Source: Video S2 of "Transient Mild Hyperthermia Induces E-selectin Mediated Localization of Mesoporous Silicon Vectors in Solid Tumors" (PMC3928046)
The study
The authors grow human breast cancer cells as tumours in the mammary fat pad of athymic nude mice, warm some tumours mildly (about 42 °C for 20 min, near-infrared laser plus injected gold nanorods), and use intravital microscopy to test whether this changes blood flow and the behaviour of injected drug-carrier particles.

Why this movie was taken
It shows the particles late after injection, at about 60 min of circulation. The text links it to the SUM159 tumour; whether this tumour was heated or is an untreated control is not stated. Green is 70 kDa FITC-dextran injected into the blood to outline vessels. Red is fluorescently labelled disc-shaped mesoporous silicon particles (1000 × 400 nm; 5×10^8 injected). The upper half shows green and red together; the lower half appears to show the red channel alone for the same field. Live anaesthetised mouse, tumour exposed by a skin flap, laser scanning confocal, optical slice 7.1 µm. Scale bar 50 µm. The file has 5 frames; the frame interval is not given and no clock is printed.

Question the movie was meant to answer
At this time after injection, where are the red particles relative to the vessels, and does each one move or stay in place from frame to frame?

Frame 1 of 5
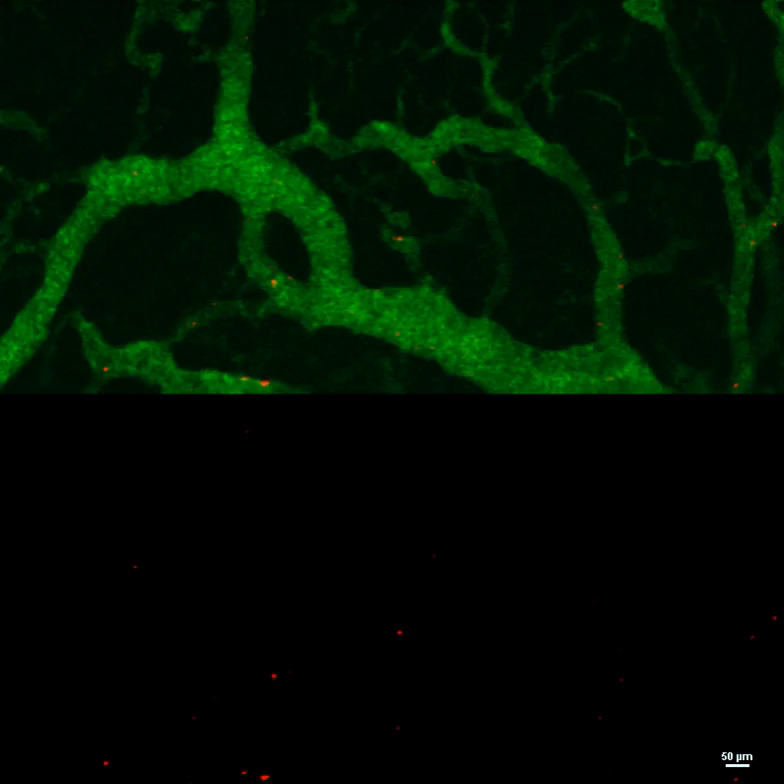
These are the blood vessels of a human breast tumour growing in a mouse mammary fat pad. They supply the tumour cells in the unlabelled tissue between them, and anything injected into the blood must travel through them. The network looks disorganised, as tumour vasculature often is: a trunk roughly 100 µm wide by this movie's scale bar splits and rejoins around a tissue island, joining uneven, tortuous branches and thin, faint ones that may be poorly perfused or partly outside the optical slice.

The vessels still hold most of the 70 kDa dextran, with sharp edges and little signal in the tissue, so gross leakage is not evident. The grainy lumen may reflect red cells, which exclude dextran, passing during the scan, with detector noise contributing.

About an hour after injection, roughly fifteen disc spots remain in view, all projecting onto dextran-filled vessels. Several lie near vessel margins, including the bright pair in the lower-left vessel, but others project well inside: the bright one at the loop's lower junction lies about 30 µm from the nearest visible vessel edge. In simulations of blood flow, micron-sized particles drift toward walls, and flattened ones turn slowly there, which favours adhesion [PMC4007071]. The largest spots far exceed one 1 µm disc, suggesting clusters or uptake by cells, though blur contributes. One frame cannot separate wall-bound from circulating discs; persistence at the same site will test that.

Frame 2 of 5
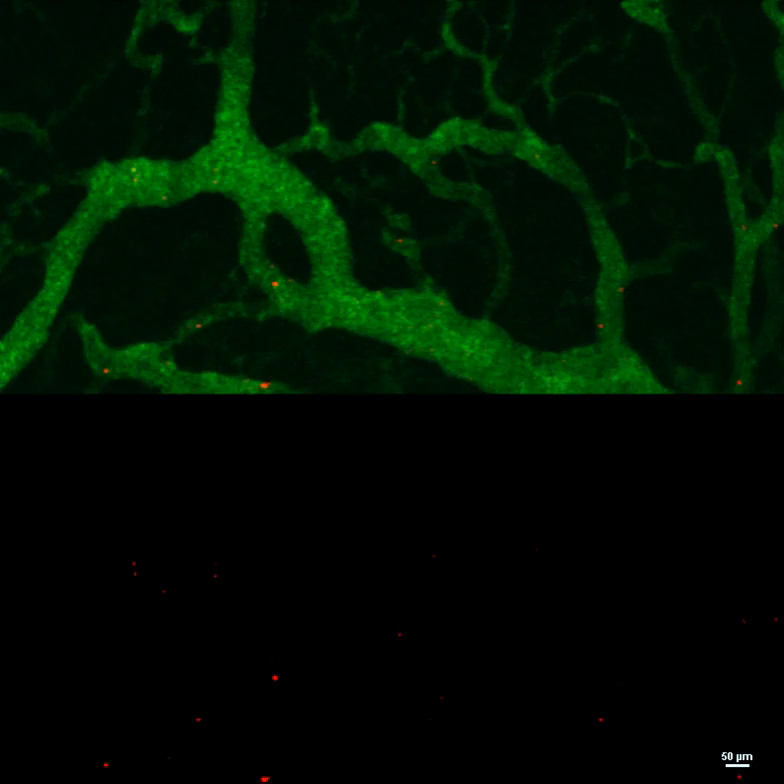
The discs are sorting into two populations: some stay at fixed sites, while others appear to be carried in the blood. The bright spot at the loop's lower junction, the brightest one in the lower-left vessel, the spot to its left, and several in the narrower branches all recur within a few micrometres, a shift small enough to be tissue motion. That fits discs adhering to the wall or held by cells there, though one repeat over an unknown interval cannot exclude slow rolling.

In the wide left trunk, the single spot is gone and several now lie in the arm, most at clearly new positions. These are probably discs passing in flow. Two of them sit about 10 µm to either side of the former site, so a local displacement is also possible for one. In the thin branch above the lower-left vessel, a spot lies roughly 10 µm from its former place, so it too may have crept or been replaced.

The fainter partner in the bright lower-left pair has dimmed almost to nothing; detachment or a small focus change could explain this. The vessels remain filled with dextran and unchanged in shape, with no new leakage evident.

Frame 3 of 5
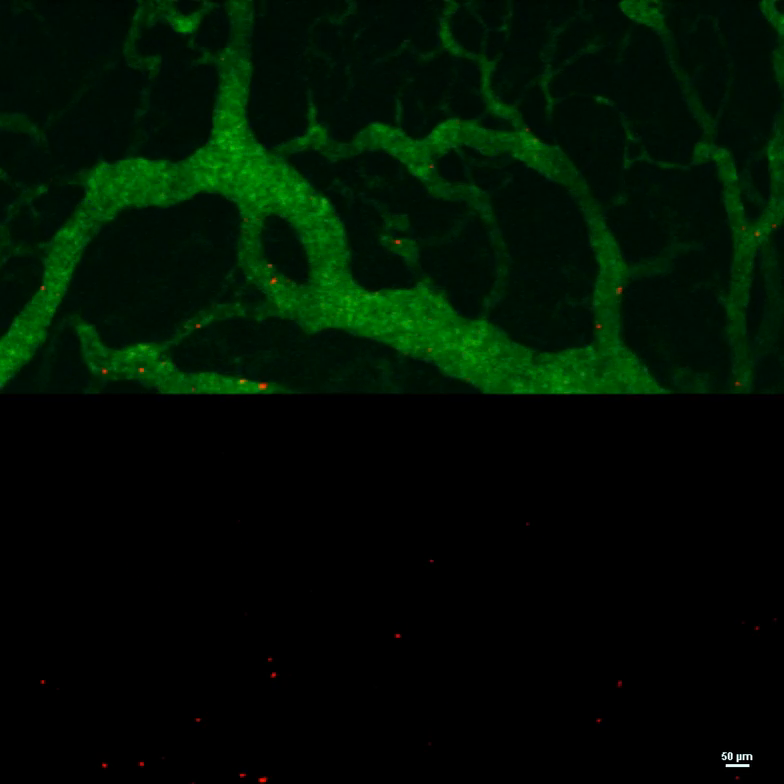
The split noted earlier is mostly holding: narrow vessels retain discs, while the wide trunk turns its discs over. In the trunk's left arm, every disc seen in the previous frame has gone, and a single one now lies further down, near the wall. That fits discs carried in flowing blood, although at this frame spacing no individual can be tracked.

The spots in the lower-left vessel and in several narrow branches recur at their sites once the slight tissue shift is allowed for. Adhesion to endothelium or capture by wall-associated cells probably holds them. The thin-branch disc that seemed to creep has now stayed within about 5 µm. The spot at the loop's lower junction behaves differently: relative to its own vessel it lies about 6 µm further up the loop's left arm, and it has become lopsided. A loosely held cluster may be creeping, or different members of one may be coming into focus.

The dimmed partner of the lower-left bright pair is back at its former site, so a focus change now explains its fading better than detachment. A faint spot higher in the loop's left arm, near its wall, also brightened in place, so not every apparent arrival is new. Another in the lower-left vessel had no visible predecessor and may have arrived. Dextran still shows no gross leakage.

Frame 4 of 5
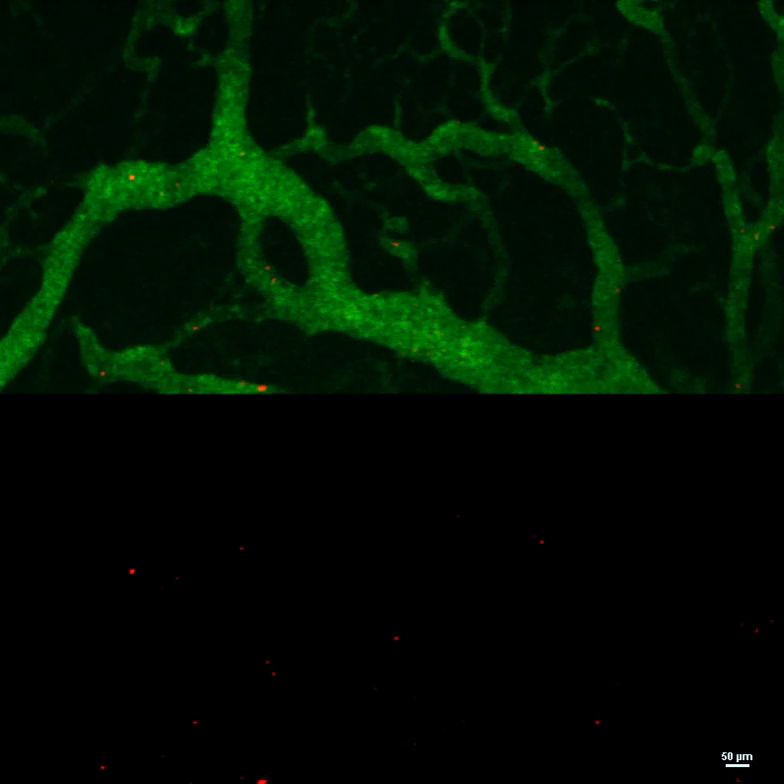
Discs are still passing through the blood alongside the retained ones, but the trunk's turnover is less clear-cut than disappearance alone suggests. In its left arm, the single disc near the wall has gone, with fainter spots now closer to the junction. The bright one further up lies, once tissue shift is removed, within about 2 µm of the spot seen in the first frame. It may be a new arrival carried in flow, a wall-held disc returning to focus, or a chance match.

The retained spots in the thin branch, the lower-left vessel and the narrow segment inside the arched branch persist. Most have shifted about 5 µm in roughly the same direction, along with the vessels, which favours tissue motion over rolling and fits anchoring to the wall or to cells there. The loop's lower spot did not follow: it has dimmed and lies about another 6 µm up the loop's left arm relative to the vessel, while the spot above it moved with the tissue. Slow creep along the wall fits, as does a cluster whose members change focus. The lower-left partner dims again in place, probably another focus change.

Vessel width is not a clean divide: a narrow-branch disc and one in the lower-left vessel disappear, a new one appears in the arched right-hand branch, and a faint spot seems to persist at the trunk's margin. Detachment, passage or loss of focus could explain the disappearances. Dextran still shows no gross leakage.

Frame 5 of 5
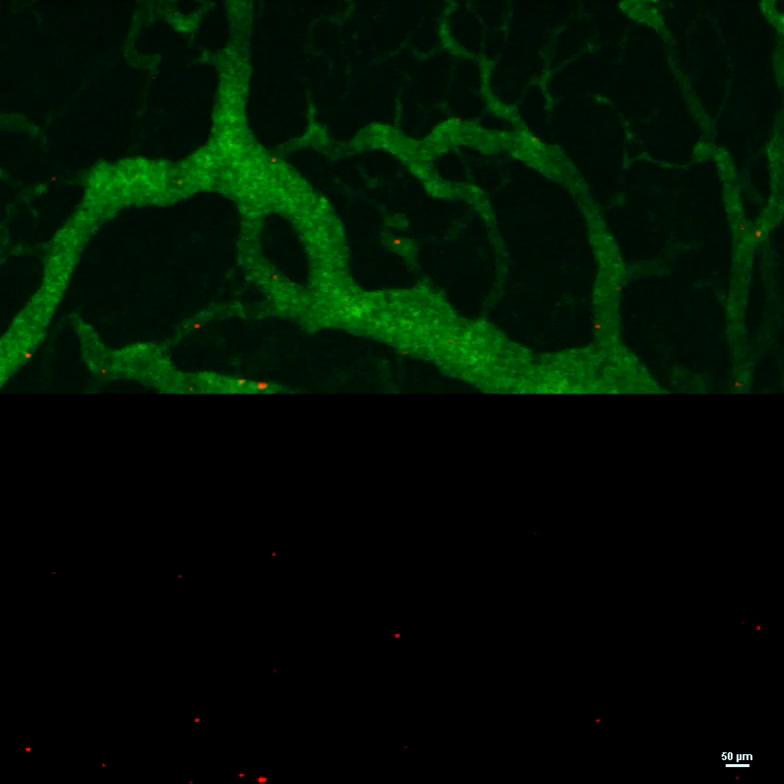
After about an hour of circulation, the tumour vessels still hold a fixed set of discs while others pass by in the blood. In the trunk's left arm the bright luminal disc is gone and another lies much further down, near the wall. A second appears near the trunk's upper edge just past the junction, which fits continuing flow, although flow direction and individual identity cannot be read at this spacing.

The discs in the thin branch, the lower-left vessel, the short segment inside the arched branch and that branch's lower end all persist. They shift together by about 5 µm with the vessels, now back the other way, so wall adhesion or capture by cells there remains likelier than rolling. The lower-left partner brightens again in place.

The loop's upper spot is lost and its lower one is now very faint. That lower spot lies about 15 µm from where it began, measured against its own vessel, so it is the one retained spot whose position has drifted steadily along the vessel. Creep followed by loss from the slice, or a cluster fading member by member out of focus, could explain this.

One faint trunk disc seen last time recurs within about 5 µm after tissue shift is allowed for, so it may be wall-bound or slow-moving: large vessels may retain some discs too. Dextran still shows no gross leakage.

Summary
Around 60 min after injection, tumour vessels deliver silicon discs in flowing blood and retain some, probably at the wall. Timing within the movie is by frame only, as no interval is given.

The irregular network held 70 kDa dextran throughout, without gross leakage or obvious change in calibre. Fewer than twenty disc spots were in view at a time, essentially all projecting onto dextran-filled vessels. From frames 1 to 5, discs persisted at two lower-left sites, in the short segment inside the arched branch and at that branch's lower end, staying within about 2 µm once tissue shift is removed. They moved back and forth by about 5 µm with the tissue, favouring anchoring over rolling. The thin-branch spot also recurred, after an apparent 8 µm step between frames 1 and 2. The loop-junction spot was the exception: from frames 2 to 5 it drifted about 15 µm up the loop's left arm relative to its vessel while dimming, so it may creep, or be a cluster changing focus.

In the wide trunk, discs appeared and vanished between frames, as expected for flow. The contrast is not absolute: some trunk spots recur near earlier positions, and some narrow-vessel spots disappear. Endothelial adhesion and uptake by wall-associated cells remain unresolved.

Video S1, which starts just before the discs arrive and whose decoded clock runs to about 16 min, shows the same vessels. There, about 32 s apart, many more discs fill the trunk and few recur in place, while narrow sites progressively collect fixed ones. Its printed scale bar disagrees with this movie's, and would make every distance here about a third smaller.

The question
The movie answers this partly. Location is fairly clear: in all five frames, discs project onto dextran-filled vessels, although one optical slice cannot distinguish lumen, endothelium and tissue directly above or below.

Several discs stay in place, shown by their recurrence across frames 1 to 5. One seems to creep. Others change: the bright trunk disc in frame 4 is absent in frames 3 and 5, and the trunk's lower left arm holds discs at different places in frames 3 and 5. These probably pass in blood, but focus changes and the unknown interval prevent tracking. The movie cannot show whether heating changed anything.

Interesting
1. Some discs may be held for most of the hour. Three retained sites match Video S1: a hooked side branch inside the arched branch that seems to join the trunk (within about 8 µm), and two at the right-hand confluence (within about 3 µm). Confidence is moderate for shared sites, low for the same discs, as the gap was not seen. Slow or disturbed flow might favour capture; in a flow chamber, antibody-coated particles bound endothelium less at higher shear [PMC4741872]. Continuous imaging with red-cell velocities at these sites would test both.

2. The brightest lower-left spot far exceeds one disc and persists throughout. It could be a cluster or discs inside a phagocyte or endothelial cell. Persistence is certain; the cause is not, since blur enlarges spots. High-magnification stacks with endothelial and macrophage labels would distinguish these.

3. A spot in the trunk's left arm appears at the same place, within about 2 µm, in frames 1 and 4, with two others about 10 µm to either side in frame 2 and none in frames 3 or 5. This could be a wall-bound disc drifting through focus, repeated transient capture or chance. Confidence is low; fast volumetric imaging with motion correction would tell.

